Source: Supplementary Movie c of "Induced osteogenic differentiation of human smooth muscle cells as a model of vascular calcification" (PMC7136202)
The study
The authors isolate smooth muscle cells from diseased human arteries, compare them with commercial cells from a healthy coronary artery, and test how donor and culture medium affect their markers, contractility, proliferation and response to osteogenic stimulation.

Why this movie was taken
It is part of a functional test of the cells from six donors (ID1 to ID6). Cultured cells were stimulated with 10 µM carbachol and filmed for about 15 min at 37 °C and 5% CO2. Movies a to f show cells in their own expansion medium; by letter order this should be donor ID3 (pathologically altered artery, DMEM with serum), but the file does not name the donor. Single panel, transmitted light in greyscale, no fluorescent marker, 5× or 10× objective. The printed clock (h:min:s) runs from 0 to 14 min 4 s; many frames of the file are repeats, with about 19 distinct images. Scale bar 250 µm.

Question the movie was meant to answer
Do the cells change shape or spread area during carbachol exposure, and if so which cells, when and by how much?

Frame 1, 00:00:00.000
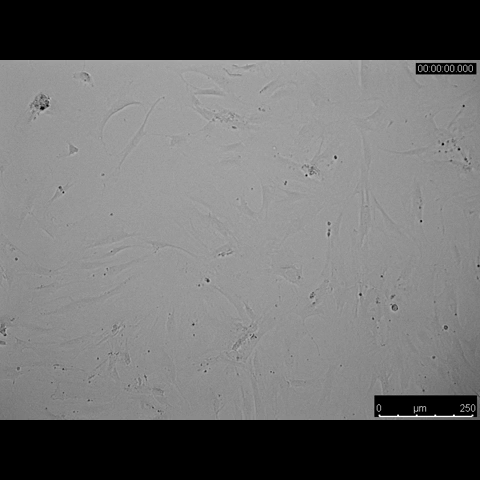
These human arterial smooth muscle cells are attached to a rigid dish, where actin-myosin bundles pull against focal adhesions and spreading balances tension. In smooth muscle generally, carbachol activates muscarinic receptors, chiefly M3. Gq and phospholipase C then release stored calcium through IP3, calmodulin switches on myosin light-chain kinase, and RhoA/ROCK sustains the force by restraining myosin phosphatase. The test asks whether this pathway still shortens the cells. Serum-expanded cells often lose receptors and contractile proteins, and firm adhesion can let a cell raise tension without shortening, so a lack of shape change would not prove a lack of response.

At clock zero the cells are mostly spread and subconfluent, and so thin that they barely refract the light. A spindle cell in the sparse area spans roughly 280 µm including its fine tail, and beside it a crescent-shaped cell holds a smoothly curved edge, as expected for a margin under tension between anchored ends. A small triangular cell nearby is more compact, while cells below lie in loosely parallel arrays. The mixed shapes suggest varied spreading or phenotype, but cannot identify contractile cells without markers. Dark granular clumps are probably dying cells or debris. This is the reference state; whether carbachol is already present is not shown.

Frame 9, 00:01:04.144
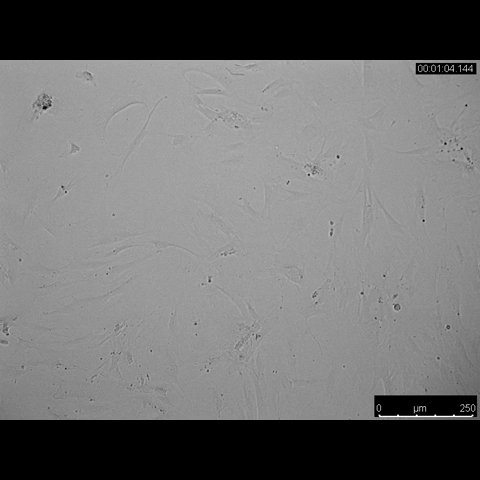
The cells hold their spread shapes through the first minute, with no clear shortening. The long spindle cell keeps its length, and a fine process still links it to its neighbour; the crescent cell's margin has not tightened, and the small triangular cell has not rounded. Cells and debris shift together by a few micrometres, which is stage drift rather than traction, and slight focus change can explain why some thin processes look fainter or clearer.

In intact smooth muscle, muscarinic calcium release and myosin phosphorylation usually develop within seconds to a minute, so a fast, strong contraction would probably have begun by now if carbachol were already present. The adhesions may be holding length constant while tension rises, or the cultured cells may have too few receptors or contractile proteins. Shape alone cannot separate these, and slower ROCK-dependent retraction remains possible.

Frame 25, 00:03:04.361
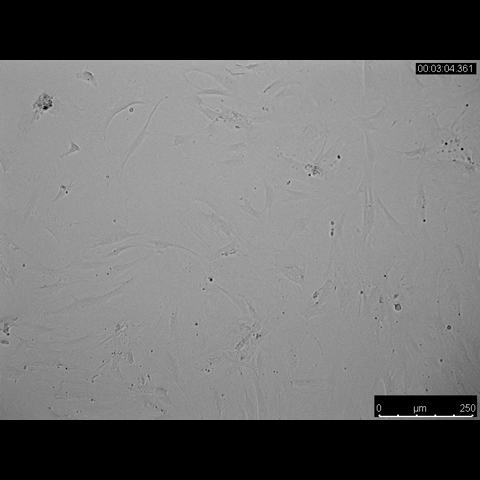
Most of the cells still hold their length three minutes in, so there is no coordinated contraction. The long spindle cell keeps both ends anchored and the crescent cell's edge keeps its curve.

The small triangular cell is the one that is reshaping. Its blunt front margin has come in by roughly 5 µm since the start and become smoother, while the trailing process, very faint through 1:04, has become a continuous, thicker strand that still ends at the same anchored point. Cytoplasm is probably being redistributed along the cell toward that anchor. Actomyosin tension raised by carbachol could do this, but so could the ordinary edge turnover of a small, motile cell, and nothing here separates the two. Its larger neighbours do not follow, so any response would be cell-specific.

Beside the granular cluster at the far side of the field, a tapered cell looks heavier and irregular at 3:04. A loose fragment is probably lying over it, because the cell's two ends stay where they were and only the middle is obscured. The round body now by the crescent cell was absent at 2:04 and is probably a floating cell or debris, since the adjacent margin is undisturbed.

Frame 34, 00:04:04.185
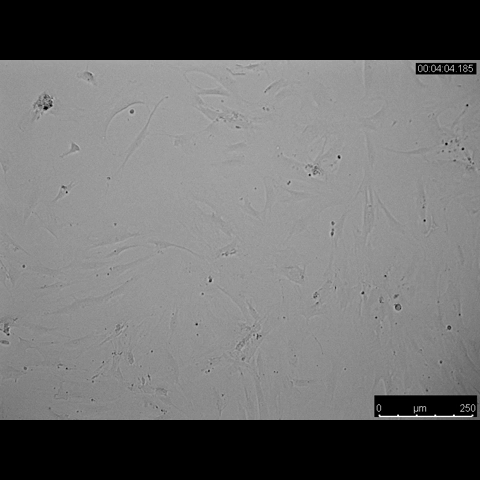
The cells still hold their spread shapes four minutes in, and no cell shows a convincing carbachol response. The tapered cell beside the far granular cluster is uncovered again, with a long, slender process and a smooth body of the same length as before. The irregular fragment that lay over it is probably the one now near the end of the cell with a row of granules, roughly 200 µm away. A journey of that length in one minute needs carriage by the medium, since no adherent cell moves so fast, and the cells it leaves behind are unchanged.

The long spindle and crescent cells keep their outlines, with fainter thin tips best explained by focus. The small triangular cell holds the shape it had a minute ago: a broad body with its side corner still extended, and a thickened trailing process fixed at its tip. Tension in the population may therefore be unchanged, or raised but held by adhesions. The round body beside the crescent cell has stayed, so it has probably settled.

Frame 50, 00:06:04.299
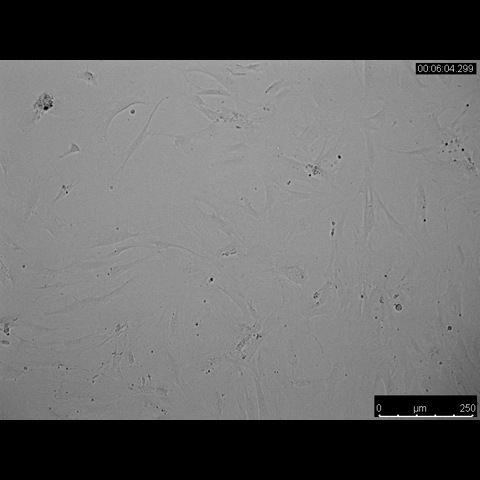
The cells still show no shared contraction or relaxation six minutes in. The long spindle cell keeps both ends anchored and its fine link to its neighbour, and the crescent margin keeps its curve. Two small edge movements can be seen. The branched cell in the denser region has begun to draw in the very tip of its thin tail, by about 5 µm, while a granule farther up the tail stays put. The small triangular cell has become slightly narrower across its side corner. Both are local, a few micrometres each, and fit single weak adhesions letting go rather than a cell-wide pull. Contractile force elsewhere must be weak, or balanced by adhesions; shape cannot say which.

The fast movement is not cellular. The irregular fragment that lay beside the cell with a row of granules has travelled about 340 µm in two minutes, at a near-steady pace and in a nearly straight line. Migrating smooth muscle cells in culture average about 0.5 µm per minute (PMC5088226), so this is debris carried by the medium. Small particles, including one by the spindle cell's tail, drift the same way more slowly. The cells the fragment passed over keep their outlines, and the granule-row cell looks the same now that it is uncovered.

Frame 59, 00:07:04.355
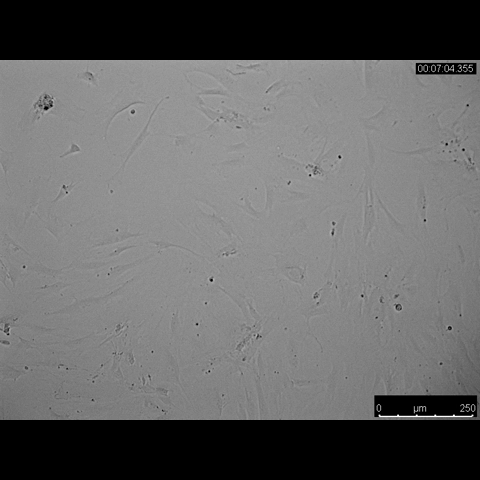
The cells keep their overall length through the seventh minute, so a slow, ROCK-sustained shortening of the population is not showing either. The long spindle and the crescent keep their length and outline, and slightly sharper or fainter edges fit a small focus change. The small triangular cell still has its side corner, and its trailing process is growing denser.

The branched cell in the denser region is informative because its long, thin tail is where retraction should show easily. The tip is now about 7 µm short of its position at 3:04, a pace of 1–3 µm per minute. The pull is confined to the end: a granule some 45 µm closer to the body has not moved, and the tail's gentle bend persists. A process held only at its ends would tend to straighten under rising tension, so this tail is probably anchored along its length and has lost only its last adhesion. That is how a trailing end normally turns over in a motile cell, and it could also occur under a modest rise in force. Weak muscarinic signalling, little contractile protein and firm adhesion all remain possible for the other cells.

The drifting fragment is no longer visible; at its earlier pace it would now lie behind the scale bar. No cell lifted or changed shape where it had been.

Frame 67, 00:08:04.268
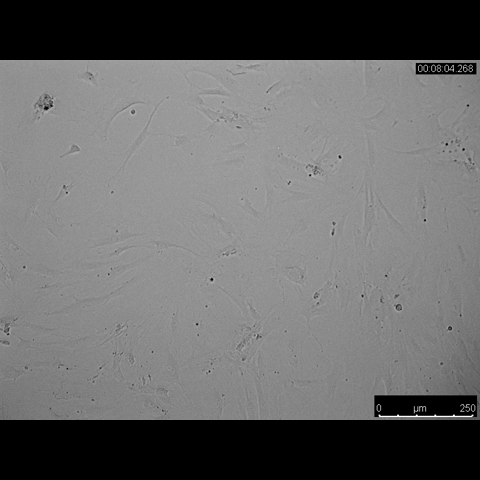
Most of the cells still hold their length and spread area eight minutes in, but two small ones are changing their edges. The triangular cell's side corner, sharp until now, is starting to round off and slide toward the body, and the trailing process behind it stays thick and fixed at its tip. The compact cell near the large granular clump is losing the definition of its blunt lobe, while a small knob has appeared at the opposite margin. Letting go on one side while reaching out on another is typical of small motile cells; a drug effect on them is possible but cannot be shown here. The long spindle and crescent cells keep their anchored ends. The branched cell's tail tip has almost stopped, about 8 µm short of where it began, and the tail keeps its bend. Thin edges fade or clear across the field, which fits a focus change rather than ruffling or spreading.

The round, strongly outlined body in the denser region, about 20 µm across, is probably a detached or rounded cell. It is a useful comparison, because a cell that fully pulled in its edges would come to look like this, and none has.

Several minutes would normally be enough for calcium- and ROCK-driven force to develop if carbachol were already present. Any force in the larger cells is therefore probably weak, or is held by adhesions without shortening.

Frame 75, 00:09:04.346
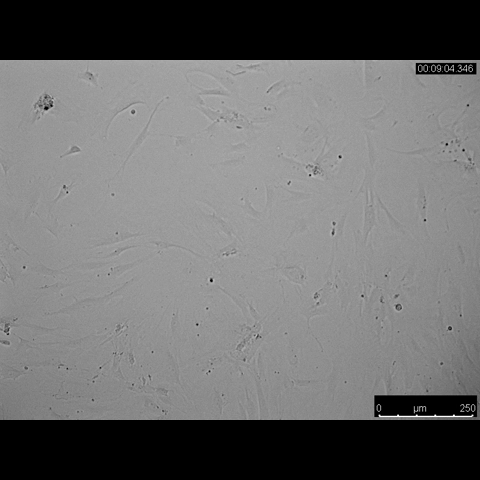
The small triangular cell has pulled in its side corner during the ninth minute, while the larger cells show no net contraction. Its extent across that corner falls from about 24 to 22 µm in this minute, and was near 29 µm at the start. The corner now ends in a smooth dome, the body refracts more strongly, and the trailing process stays anchored at its tip. A released corner would be drawn in by tension already stored in the cortex, and the cytoplasm would pile up into a thicker body, as seen. Whether carbachol added to that tension cannot be told.

The long spindle cell measures about 280 µm including its fine tail, and its ends have not drawn together. At this scale a shortening of about 5%, or some 15 µm, should be noticeable, so any change is smaller than that. The crescent cell also keeps its form, and the branched cell's tail now holds still.

In the denser region, some pale margins are easier to see, including an oval outline below the granules. Cells stay in place and contrast changes across the field, so focus explains this better than thickening. No gaps are opening between these neighbours, as they might if the cells pulled inward together. Unchanged force and force borne by the adhesions remain equally possible for them.

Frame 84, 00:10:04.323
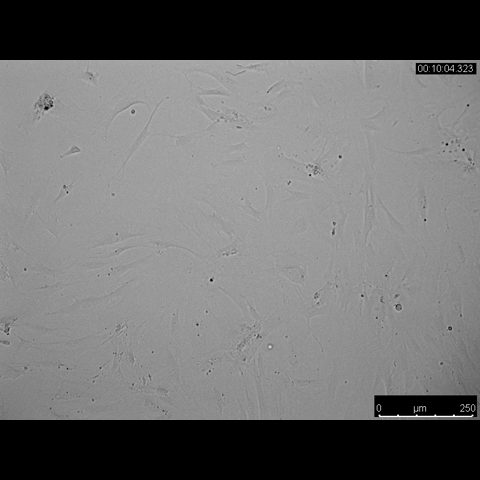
The larger cells still hold their spread area at ten minutes, with no sign of late shortening. In the denser region, the narrow cell with two parallel processes and its slanting neighbour keep their lengths and spacing. The cell with a row of granules gives a finer check: if those granules sit in or on the cell, a contracting cytoplasm should draw them all together. The two upper granules keep their spacing to within half a micrometre. Only the end granule has crept nearer, by about 2 µm over the whole ten minutes, so this is movement of one body and not compaction of the cell. The long spindle and crescent cells also stay extended. Any added actomyosin force there is too weak to deform the cells, or is borne by their adhesions.

The small triangular cell is the exception. Its side corner has almost gone, leaving a low dome on a slimmer body about 20 µm across, still tied to the dish by its trailing tip.

A bright round body about 15 µm across has appeared beside the lower granular cluster. It could suggest a cell that has rounded up, but no spread cell is missing there and no retraction fibres surround it. It is more probably a loose cell or debris drifting in above the focal plane.

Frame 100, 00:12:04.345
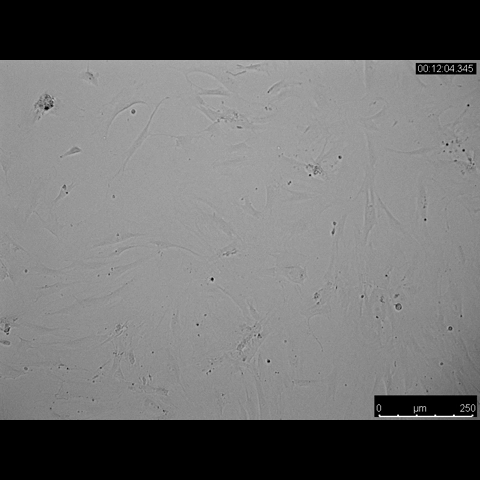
The larger cells still hold their length and area at twelve minutes, so a late contraction has not emerged. The long spindle cell's ends remain the same distance apart, the crescent cell keeps its curve, and the branched cell's tail keeps its present tip and bend. In other systems, sustained agonist exposure can desensitise muscarinic receptors within minutes. If carbachol was present from the start, a first strong response now becomes less likely, although force held by adhesions would still be invisible.

Two small cells have finished their reshaping or nearly so. The triangular cell is now a slim wedge whose lost corner does not return. The compact cell near the large granular clump has drawn in its blunt lobe and carries a distinct knobbed process on the other side, most obvious at 11:04, so its outline has become star-shaped. Since one margin retracts as another extends, this is reorganisation of the edge rather than contraction of the whole cell.

The bright body beside the lower granular cluster was not a cell rounding up. By 11:04 a compact dark body lies about 40 µm away, and it stays there at 12:04. It is probably the same loose cell or particle, which drifted and sank onto the layer; the bright-to-dark switch fits a change in its height relative to the focal plane. The cells around its resting place keep their outlines.

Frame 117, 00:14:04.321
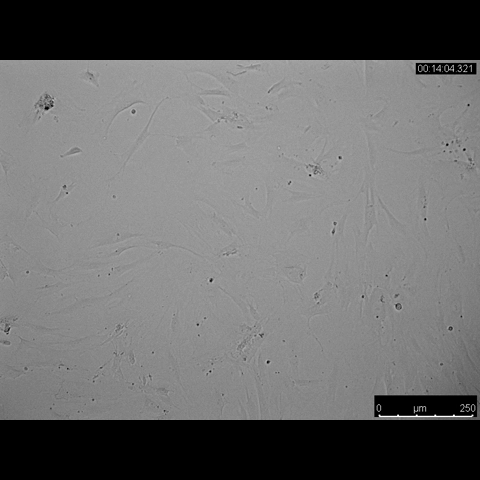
The larger cells end the movie as spread as they began, so over 14 minutes of filming there is no population-wide contraction. The long spindle cell still spans about 280 µm and the crescent margin keeps its curve. In the denser region, the thin margin around the granules is now easier to follow, but its neighbours have not moved, so focus explains this better than new spreading. The dark body that settled near the lower granular cluster shifts only a few micrometres, like a loosely resting particle.

The changes are local. The small triangular cell has narrowed from about 29 to 19 µm and become a slim wedge, but the area of its body stays within about 5% and its trailing process is thicker, so it has redistributed rather than clearly shrunk. The branched cell's tail tip rests about 9 µm short of its starting point. A short, narrow cell near the edge of the field has glided about 10 µm lengthwise, both ends moving together, which is crawling at roughly 0.7 µm per minute.

Any shortening is below about 5% in the clearest large cell, but tension could have risen unseen. Serum medium often favours a less contractile phenotype, and its lipids can keep RhoA active, perhaps leaving little extra force to recruit. A contraction completed before filming also remains possible. Calcium, myosin phosphorylation or traction measurements would separate these.

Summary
Arterial smooth muscle cells balance actomyosin tension against adhesions to the dish. Carbachol, if muscarinic receptors are present, should raise tension through calcium, myosin phosphorylation and RhoA/ROCK, but firm adhesion can hide that force. From 0:00 to 14:04 the population does not contract together: the long spindle cell keeps its roughly 280 µm span, the crescent cell its curve, and neighbouring cells in the dense region their spacing.

The activity is at single edges. The small triangular cell smooths its blunt front and thickens its trailing process in the first minutes, then draws in its side corner, mostly from 8:04 to 11:04, and ends as a slim wedge. The compact cell near the large granular clump loses a blunt lobe and gains a knobbed process between about 7:04 and 11:04, becoming star-shaped. The branched cell's thin tail loses about 9 µm at its tip between 3:04 and 8:04. A short, narrow cell crawls about 10 µm. These look like edge turnover and migration rather than whole-cell shortening. The irregular shape at 3:04 was a passing fragment, and the bright body at 10:04 a settling particle.

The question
The movie answers partly. Most cells show no measurable change in shape: 0:00 against 14:04 puts any shortening of the spindle cell below about 5%. The triangular cell narrows by about 10 µm (29 to 19 µm), but its body area stays within about 5%, too little to call a loss of spread area. The compact cell becomes stellate, with no clear net area change. Faint margins and shifting focus prevent reliable area measurements across the population. Without a pre-stimulus period, an unstimulated control or a marked time of carbachol addition, none of these changes can be assigned to carbachol, and unseen tension remains possible. Other work makes this a hard test: human aortic smooth muscle cells lose area after carbachol on soft 12 kPa gels, and its authors argue that on plastic or glass area changes reflect membrane retraction rather than contraction (PMC8830533).

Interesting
1. The small, less spread cells remodel while large ones move, at most, a tail tip. Small cells may have fewer or younger adhesions, so the same tension moves their edges more, or they may simply be more motile. I am fairly sure of the shape changes and unsure of the cause. Compare vehicle, carbachol and ROCK-inhibited cells, with paxillin imaging and traction microscopy, on soft and rigid supports.

2. Several cells carry dense granule clusters that persist throughout. They could be lysosomes, lipid, engulfed debris or mineral, perhaps related to the diseased artery; smooth muscle cells that turn migratory in culture do engulf debris (PMC5088226). The clusters are clear, but their identity and even their location inside cells are not. LysoTracker, lipid and calcium stains with confocal sections would tell.

3. A particle near the spindle cell's lower tail moves about 60 µm net, more than half of it between 4:04 and 7:04. Several others, 40–90 µm net, and the fast fragment move in a similar direction, so flow is much likelier than transport by cells (fairly sure). Inert beads would map the flow and show whether carbachol mixing or shear itself disturbs the cells.

